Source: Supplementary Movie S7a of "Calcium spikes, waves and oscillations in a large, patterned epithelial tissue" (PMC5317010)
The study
The authors dissect wing imaginal discs, the larval epithelial sacs that form the adult wing and part of the thorax, from third-instar Drosophila larvae, keep them in culture and film calcium. They ask what calcium dynamics this tissue shows and how these depend on culture conditions and on the calcium machinery.

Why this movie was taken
It is one step of a medium comparison in which one disc was filmed successively in PBS, in Schneider's medium, and in Schneider's medium with 5% fly extract. This movie is the Schneider's medium step, without fly extract. The disc expresses the calcium sensor GCaMP5G in all cells (greyscale, brighter when cytoplasmic calcium is higher). Single panel, camera-based fluorescence with a 20x objective, at 23 °C. The printed clock is mm:ss and runs from 00:00 to 10:45 over 130 frames, about 5 s apart. There is no scale bar and no regions of the disc are labelled.

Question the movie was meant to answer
What GCaMP activity, if any, does a wing disc show in Schneider's medium alone, and where and when?

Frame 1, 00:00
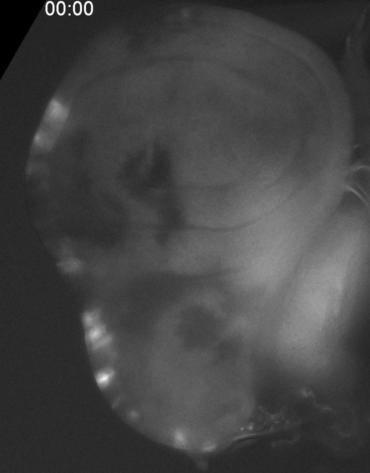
This is a larval wing disc, a flattened epithelial sac. The broad rounded end is probably the pouch, which forms the wing blade. Curved folds, probably the hinge, separate it from the narrower prospective notum, where the disc tapers to what may be its torn stalk. A thin peripodial layer covers the folded columnar epithelium.

In this tissue, other work shows that calcium waves need the IP3 receptor that releases ER calcium, the SERCA pump that takes it back, and Inx2 gap junctions that pass the signal between neighbours (PMC4980486); store-operated entry is thought to refill the ER. Activity ranges from single-cell spikes to tissue-wide waves, and more fly extract shifts it toward waves (PMC8601605); this step asks what the disc does with Schneider's nutrients and salts alone.

At the start, most of the pouch is uniformly dim, consistent with low resting calcium and no wave in progress there. Discrete cells or small groups along one lateral margin, from beside the pouch down to the notum tip, have much brighter GCaMP5G, so their calcium is probably raised. They could be spiking spontaneously or responding to dissection damage. On the opposite side, a broad glow covers the hinge and, more strongly, a lobe beyond a dark cleft, which may be a neighbouring disc. It could be thick or out-of-focus tissue, or cells with raised calcium; only change over time can separate these.

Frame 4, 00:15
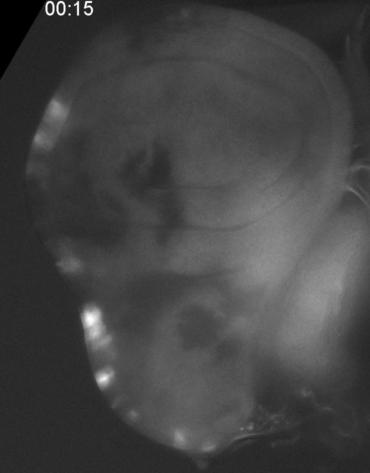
Calcium is changing cell by cell along the notum margin, while the pouch stays at rest. In the bright cluster just below the hinge, the cell or small group nearest the hinge gains GCaMP5G signal steadily over 15 s, more than doubling its excess over background. Its immediate neighbour, the brightest of the cluster at the start, hardly changes except along the shared border, where blur from the firing cell could explain the gain. A rise spread over several 5 s frames would fit ER release through IP3 receptors. The neighbour's steady level gives no clear sign of a relay through gap junctions, and nothing spreads further into the notum.

The separate bright spot farther down the margin and those at the notum tip hardly change, so they may be holding calcium high, possibly after damage, or changing more slowly. The pouch stays dim. The broad glow on the opposite side is already falling, by about 6% in the lobe beyond the cleft, while the pouch signal does not; that weakly favours calcium recovering there over simply thick tissue.

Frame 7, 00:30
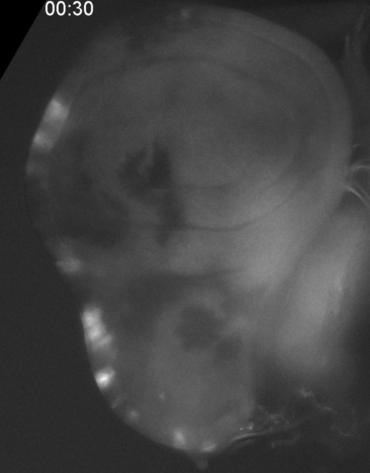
The cell or small group nearest the hinge is now bringing its calcium back down, so its earlier rise was a transient. Its GCaMP5G signal peaks near 00:15 and falls at each step to 00:30, though it stays well above the resting tissue. A fall over about 15 s fits ER release slowing while SERCA, and probably plasma-membrane pumps, clear calcium, although the sensor's own unbinding slows the apparent decay. The adjacent bright cells do not clearly rise as it falls, which weakens the idea of a signal relayed through gap junctions and favours cells cycling locally.

Inside the notum, away from the margin, a tiny spot appears by 00:25 and persists at 00:30. It may be a single cell beginning a spike, but it is small enough that a drifting particle remains possible.

The other margin cells hold their high signal and the pouch stays at rest, so Schneider's medium alone has so far produced only scattered, local activity.

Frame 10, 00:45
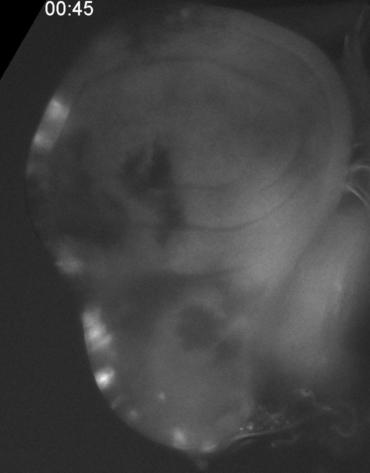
The cell or group nearest the hinge at the notum margin has now cleared most of its calcium. Its GCaMP5G has lost about four fifths of the excess left at 00:30 and is close to the level it will have to hold if it is like its raised neighbours, still above the surrounding tissue. The steep part of the fall takes about 15 s, much like the observed rise, and then flattens into a slower tail, as expected when SERCA and plasma-membrane pumps outpace a release that has stopped and then slow as calcium nears its set point. Its bright neighbours and the cells beside the pouch keep their signal, so their calcium is probably held high, as damaged edge cells might do.

The tiny spot inside the notum stays in place and becomes clearer, which favours a cell with rising calcium over a drifting particle, though attached debris is still possible. Tissue around it does not brighten, so nothing is spreading.

The broad glow opposite goes on falling; the lobe beyond the cleft has lost almost a quarter of its starting signal above background, while the pouch has lost about 1%. Bleaching would dim both, so calcium is probably recovering there, in place and without a moving front.

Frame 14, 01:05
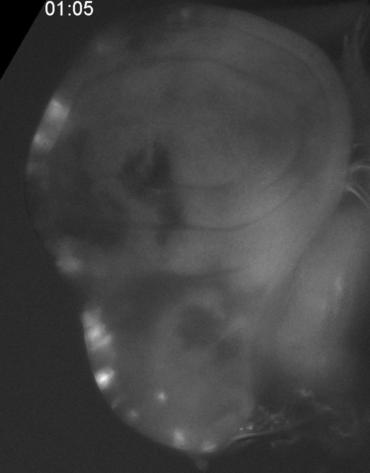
A single cell inside the notum is probably still raising its calcium. The tiny spot's GCaMP5G signal nearly doubles over these 20 s without changing place, which weakens the drifting-particle reading, though attached material is not excluded. If it is a cell, its calcium has been climbing for about 40 s, more slowly than the earlier transient below the hinge. Weak IP3-driven release only slightly outpacing SERCA could do this, as could calcium leaking through a damaged membrane. Its neighbours stay at rest, so any IP3 or calcium crossing gap junctions is probably too little to trigger release in them.

At the pouch margin, beyond the bright cells and away from the hinge, a small patch brightens stepwise in every frame from about 00:45, so another weak local rise is under way there. The established margin cells largely keep their high signal, and the pouch interior remains quiet. The glow opposite keeps falling without a front; in the lobe beyond the cleft it has now lost about a third of its starting signal above background, which fits a slow calcium recovery better than a wave.

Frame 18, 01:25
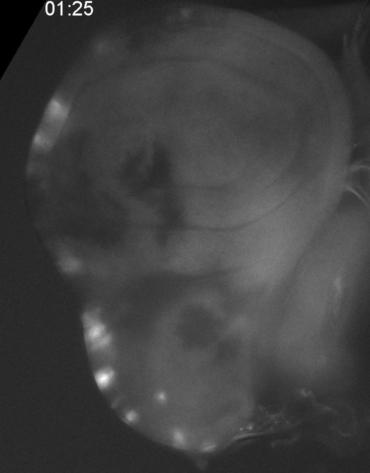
Another margin cell, or a small group, is now raising its calcium near the notum tip. Between the steady bright spot and the tip cluster, a faint spot's GCaMP5G jumps between 01:05 and 01:15 and then climbs more slowly, still highest at 01:25. A fast step followed by a slower climb would suit IP3-driven ER release with some entry adding to it; entry through a damaged membrane is also possible. The tip cells on one side hold their level and the steady bright spot on the other gains only slightly, so this looks like local firing rather than a signal relayed through gap junctions.

The spot inside the notum has almost stopped climbing, so if it is a cell, release and clearance may now roughly balance. The small patch at the pouch margin has also stopped rising and holds a low plateau, about 40 s after it began. This is a weak, slow local transient, quite unlike the step near the notum tip. The pouch interior remains at rest, and the glow opposite continues to fade.

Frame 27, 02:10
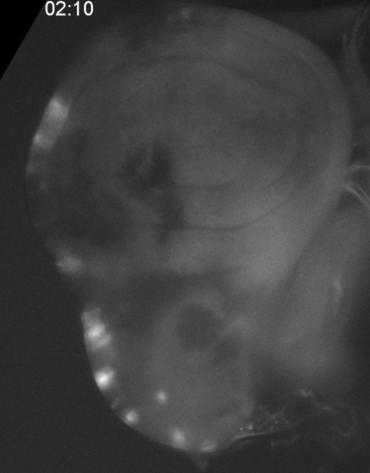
Calcium rises briefly somewhere beneath or above the pouch epithelium, the first activity in the pouch. A round patch about a fifth of the disc's width brightens faintly at 01:50, is fading at 01:55 and is gone by 02:00. It has no cell outlines while the folds stay sharp, so its source is probably out of focus, perhaps in the other epithelial layer; blur hides whether it is one bright cell or a group. It stays in place, so it is a pulse rather than a travelling wave.

The recently activated cell or group near the notum tip reaches its highest level around 01:50 and stays raised, unlike the earlier transient below the hinge. ER release or entry may roughly match SERCA and membrane pumping; a damaged edge cell leaking calcium would look similar. The spot inside the notum also persists without recruiting its neighbours.

The small patch at the pouch margin falls from 01:30 and is back to rest by about 01:45, so its local transient lasted roughly a minute. The broad glow opposite has nearly finished falling by 02:10. The lobe beyond the cleft took about 50 s to lose half its excess, as a calcium recovery there would.

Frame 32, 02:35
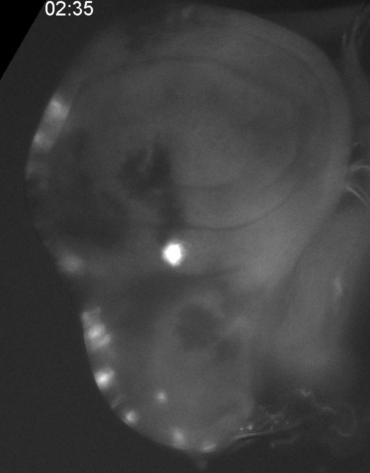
A single cell, or a tight group, in the hinge fires a strong calcium rise, the most intense event so far. Its GCaMP5G is barely raised at 02:15, bright by 02:20, then saturates, and the bright area widens more slowly to 02:35. The fast onset suits regenerative ER release, with calcium promoting further opening of IP3 receptors; sudden entry through a damaged membrane is also possible.

The widening keeps a compact, slightly angular outline, as a cell filling with calcium or recruitment of immediate neighbours would, although saturation and blur also enlarge it. Against columnar cells only a few micrometres wide, it looks large, so it could be several of them or one flat peripodial cell. No front leaves it, so any gap-junction relay is very short-range.

At 02:35 the pouch interior glows faintly again at almost the same place as at 01:50, as a broad, blurred patch. The tissue between it and the hinge cell stays dark, so this is probably the same out-of-focus source pulsing a second time after about 45 s rather than a response to the hinge cell. The margin cells and notum spot hold or dim slightly.

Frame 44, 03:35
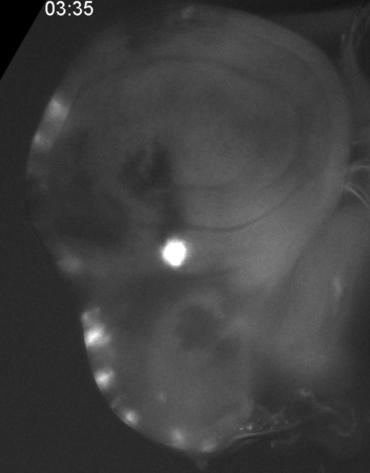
The hinge and pouch now show a broad, faint calcium rise beside the hinge cell. It appears at 03:30 next to that cell on the side away from the bright margin. At 03:35 it is stronger and a second lobe glows in the pouch, where the earlier faint pulses occurred. Together they span roughly a quarter of the disc's width. The glow lacks cell outlines, so it probably comes from an out-of-focus layer, perhaps the peripodial epithelium; whether many coupled cells or a few bright ones rise is hidden by blur.

The hinge cell, or tight group, is holding its calcium very high: its GCaMP5G has stayed saturated for over a minute, far longer than the earlier transient below the hinge. Entry from the medium probably sustains it, through store-operated channels or a damaged membrane. Its bright area widens mostly by about 03:05 and then nearly stops, so at most immediate neighbours joined, and this steadiness means glare cannot explain the new glow.

The notum spot falls in place to about a third of its peak, favouring a cell completing a slow transient over debris. At the margin between pouch and hinge a cell fires briefly near 02:50. Between 03:25 and 03:35 a cell or small group in the cluster below the hinge brightens quickly, so at least some of these cells can still fire.

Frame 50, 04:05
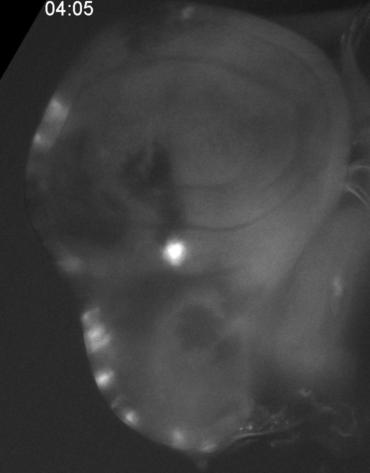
The broad, faint calcium rise beside the hinge cell peaks at about 03:45 and is nearly gone by 04:05. It lasts roughly half a minute and stays where it began, while its pouch lobe is lost after 03:35. It therefore behaves as a local transient in a probably out-of-focus layer, not a wave that crosses the disc. In wing discs with reduced IP3 receptor, bursts of about 44 s involve small groups, sometimes up to 50 cells, without becoming waves (PMC4980486); a similar stalled relay is possible here.

The hinge cell, or tight group, is now clearing its calcium after about a minute and a half at saturation. Its GCaMP5G holds until about 03:55, then drops quickly, leaving a saturated core with a dimmer rim. It begins to fall as the broad glow fades, but nothing shows that one drives the other. Clearance may have begun earlier, hidden by saturation. Recovery argues against a permanently open membrane wound, though a resealed one remains possible. More likely, release and entry have slowed enough for SERCA and membrane pumps to win.

The margin cell or group that fired at 03:35 also fades, completing a shorter transient, and the notum spot is close to resting level. Near the pouch's dark fold, toward the bright margin, a tiny spot appears at 03:50 and nearly vanishes by 04:05, probably a brief single-cell spike, although a passing particle is possible.

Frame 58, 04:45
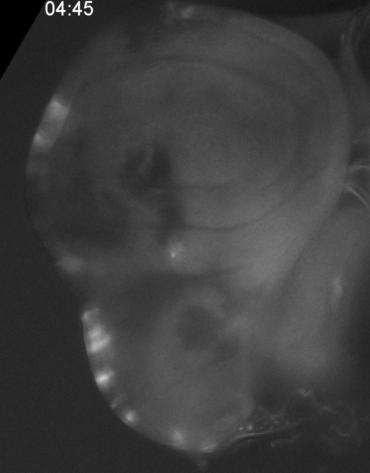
The hinge cell, or tight group, has nearly restored resting calcium, ending a transient of roughly two and a half minutes. Its GCaMP5G falls out of saturation and loses most of its brightness by 04:25, then fades more slowly to a faint haze by 04:45. This fast-then-slow decay fits SERCA and membrane pumps clearing calcium once release and entry drop, with clearance slowing as calcium nears rest. A dying cell losing its sensor could also dim, but no dark gap is left, although overlying tissue could hide one.

A tiny bright point persists off-centre within the haze. It may be the cell where the event began, still holding some calcium while recruited neighbours have recovered, or a compartment or fragment of one damaged cell.

The bright cluster below the hinge holds steady. The separate bright spot farther down the notum margin dips to about 04:25 and briefly recovers at 04:35, perhaps a weak new rise. At the pouch margin farthest from the notum, a faint patch appears at 04:15 beside an existing spot, possibly another local rise. The pouch interior stays quiet, and the hinge event leaves no spreading activity behind.

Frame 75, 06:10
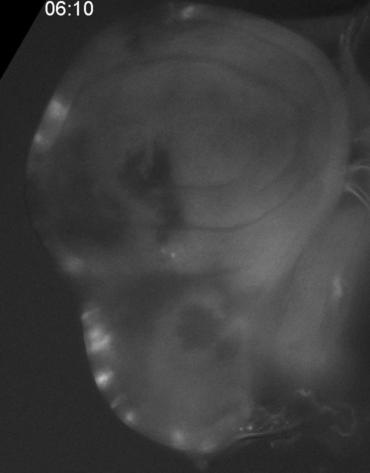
The disc has settled back toward rest, and no new wave or strong transient starts over these 85 s. In the hinge, the haze left by the large transient fades into the surrounding tissue by about 05:30, so SERCA and membrane pumps have probably completed the slow tail of clearance. The tiny bright point inside it stays in place and dims by only about a third. That different time course makes a lingering part of the same transient less likely, and favours a separate cell with sustained calcium or a fragment of a damaged cell holding bright sensor.

At 06:10 a second, fainter spot appears beside this point, toward the pouch's dark fold. It may be a neighbouring cell beginning to fire, but one frame cannot establish that.

At the pouch margin, the small patch that rose and fell in the first two minutes rises again at 04:50 and clears by about 05:20. This is a second weak transient in the same place, so those cells can refill and release again. The notum-margin cells dim gradually, apart from a small rise in the bright spot below the cluster at 05:25, so calcium clearance and bleaching are both possible. At the pouch end farthest from the notum, the faint patch fades while its neighbouring spot slowly brightens. The pouch interior remains quiet.

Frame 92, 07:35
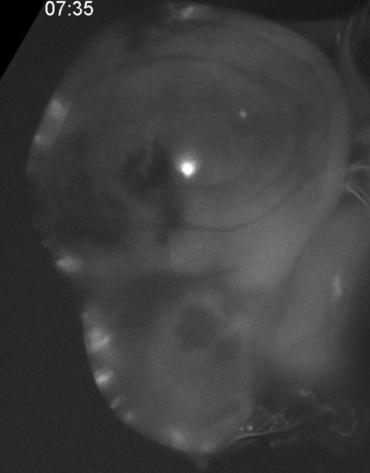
Two places in the pouch interior, quiet in most frames so far, now show raised calcium. Right beside the dark fold, a single cell or tight group goes from resting GCaMP5G at 07:20 to saturation by 07:35. Like the hinge event, this onset suits regenerative IP3-receptor opening, or sudden entry through a damaged membrane. Its round halo is probably mostly glare, so it does not establish recruitment of neighbours. A much weaker spot appears deeper in the pouch, with resting tissue between the two, so these look like separate firings rather than a relayed wave.

Earlier, a cell or small group between the dark fold and the bright pouch margin fires by 06:50 and largely clears by 07:05, a brief transient. A margin cell or group at the hinge brightens by 07:20 and stays raised.

In the hinge, the fainter spot from 06:10 is gone by 06:25, and the persistent point fades out by 07:35. A slow calcium recovery fits, although a fragment losing sensor remains possible.

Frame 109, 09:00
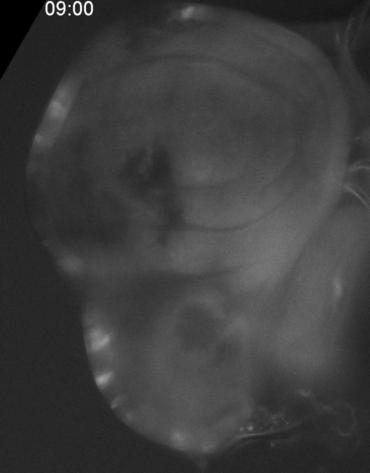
The pouch interior clears its strongest firing and then fires once more, weakly, close by. Beside the dark fold, the cell or tight group is still partly saturated at 07:50 but has almost its resting GCaMP5G by 08:05, so the whole transient lasts under a minute, against about two and a half for the hinge event. Such rapid recovery suggests one burst of ER release, with SERCA and membrane pumps clearing calcium once it ends, and makes a lasting membrane wound unlikely. The halo vanishes with the core and leaves at most a faint haze, supporting glare over recruited neighbours. The weak spot deeper in the pouch is almost gone by 07:50, as a brief spike or passing particle would be.

Just beyond the place that fired, next to the pouch's inner fold, a small soft patch appears at 08:45, peaks near 08:55 and is fading at 09:00. It may be neighbouring cells, or the same region a little out of focus, responding about 40 s after the strong event ended.

The raised margin cells at the hinge also fade, more gradually. At the pouch margin, cells directly adjoining the bright group, on the side away from the hinge, brighten by 08:45 and remain raised at 09:00. They may have been triggered by their bright neighbours through gap junctions, or fired independently. Nothing spreads into the pouch.

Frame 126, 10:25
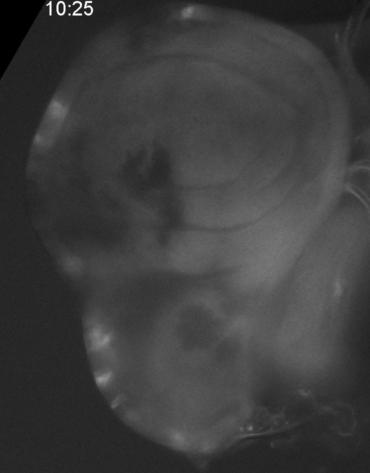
A short stretch of epithelium lining the fold between pouch and hinge, beside the dark fold, fires a brief local calcium rise. GCaMP5G is at rest there at 09:40, forms a thin streak along the fold with a weak glow on both sides from 09:45 to 10:00, is almost gone at 10:10 and is back to rest by 10:25. So short a transient fits one pulse of IP3-driven ER release quickly cleared by SERCA and membrane pumps. The streak may be a few coupled cells in a row, or one deeper cell whose light is shaped by the fold. No wave leaves it.

At the same time the upper notum glows very faintly as a broad, blurred patch, just visible at 09:40, strongest near 09:50 and gone soon after 10:00. It begins slightly before the streak and the two remain separate, so they are probably coincident events, the broad one in an out-of-focus layer like the earlier pulses over pouch and hinge.

The cells that had joined the bright pouch-margin group lose most of their signal by 09:15, completing another local transient, while the original group stays bright. The soft patch by the pouch's inner fold clears by 09:10. Schneider's medium alone still yields sparse, scattered firing, without tissue-wide recruitment.

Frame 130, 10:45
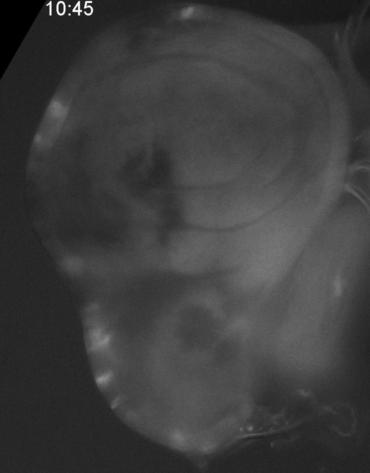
At the end of the movie, the disc is still in its quiet state, with one weak local calcium rise apparently beginning. At the hinge-facing end of the bright notum-margin cluster, a cell or small group gains GCaMP5G signal by 10:40 and keeps it at 10:45. This is about where the first transient occurred near 00:15, so the same cell or cells may be firing again after refilling their ER, although a neighbour or renewed leak at a damaged edge could look the same. The recording stops before its peak or recovery.

The rest of the margin holds its signal, and neither the fold that fired at 09:55 nor the pouch interior responds. Over the whole movie, Schneider's medium alone permits isolated transients of very different lengths, mostly at the margin and sometimes in the hinge, notum or pouch, plus a few broad, faint pulses that stay in place. Local release can evidently occur, but it never recruits the whole tissue. IP3 may stay too low in most cells to sustain a wave, or gap junctions may pass too little of it: in other wing discs, weakening Inx2 gap junctions also leaves scattered sparks instead of waves (PMC4980486).

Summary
In this epithelium, other work shows that calcium waves need IP3 receptors that open the ER store, SERCA that refills it, and Inx2 gap junctions that relay the signal (PMC4980486); store-operated entry is thought to replace lost calcium. Here GCaMP5G reports only cytoplasmic calcium, so those steps are inferred. Throughout, cells along one margin keep a raised but fluctuating, slowly declining signal, possibly because of damage, while most of the pouch rests. A margin cell or group peaks near 00:15, and a probable notum cell stays raised from about 00:25 to 04:05. The strongest lasting event, in the hinge, starts near 02:15, saturates by 02:35 and has nearly cleared by 04:45. A shorter one beside the pouch's dark fold peaks near 07:40 and ends by about 08:05. The lining of a fold fires at 09:55 and is at rest by 10:25. Besides these sharp events, broad, blurred pulses appear in the pouch (01:50, 02:35, 03:35), beside the hinge cell (03:30 to 04:05) and in the upper notum (09:50). They stay in place and fade within about half a minute, probably in an out-of-focus layer. Pumps evidently can restore resting calcium after even saturating rises. None of these events becomes a travelling wave, either because too little IP3 is available or because gap junctions pass too little of it.

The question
In Schneider's medium alone, this disc shows sparse, asynchronous, mostly local activity and no tissue-wide wave or regular oscillation. Raised calcium is most persistent along one lateral margin (00:00 to 10:45). Isolated transients arise in the notum (01:05), hinge (03:35), pouch beside the dark fold (07:35) and pouch-hinge fold (09:55), while most of the pouch stays at rest apart from faint broad pulses. In the companion recording of the same disc with fly extract, much more of the pouch changes from moment to moment, consistent with other work in which more extract turns spikes into waves (PMC8601605). The movie answers where and when clearly for this one disc over 10:45, except that blur hides which layer and how many cells make the broad pulses. It only partly separates spontaneous spikes from damage responses, and single cells from tight groups. Alone, it cannot show that the medium causes this pattern or that IP3 release underlies it; that needs replicate discs, reversed medium order and inhibitors.

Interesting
First, the hinge event lasts about two and a half minutes, but the equally saturating one by the dark fold lasts under a minute. Sustained entry or a resealing membrane could prolong the hinge event. The difference is clear, its cause uncertain; test with calcium-free medium, store-operated entry knockdown and a membrane-impermeant dye.

Second, the glow opposite the bright margin, strongest in a lobe beyond a cleft that may be a neighbouring disc, halves its excess in about 50 s and is flat after 02:15. Bleaching would not spare the pouch, and the folds stay equally sharp, so a focus change is unlikely; calcium was probably recovering from an event before filming, perhaps caused by handling or medium exchange. The later broad pulses may be similar, smaller events in another layer. Confidence is moderate for recovery and low for the layer; test with confocal sections, a calcium-insensitive reference and controlled perfusion.

Third, persistent bright cells concentrate on one margin, and some places fire again: a patch at the pouch margin rises at 00:45 and at 04:50, and the end of the notum-margin cluster at 00:15 and 10:40. They could be damaged, or a distinct excitable population. The asymmetry is clear, its meaning unknown; test with identity markers, dye exclusion and deliberate margin wounding across many discs.

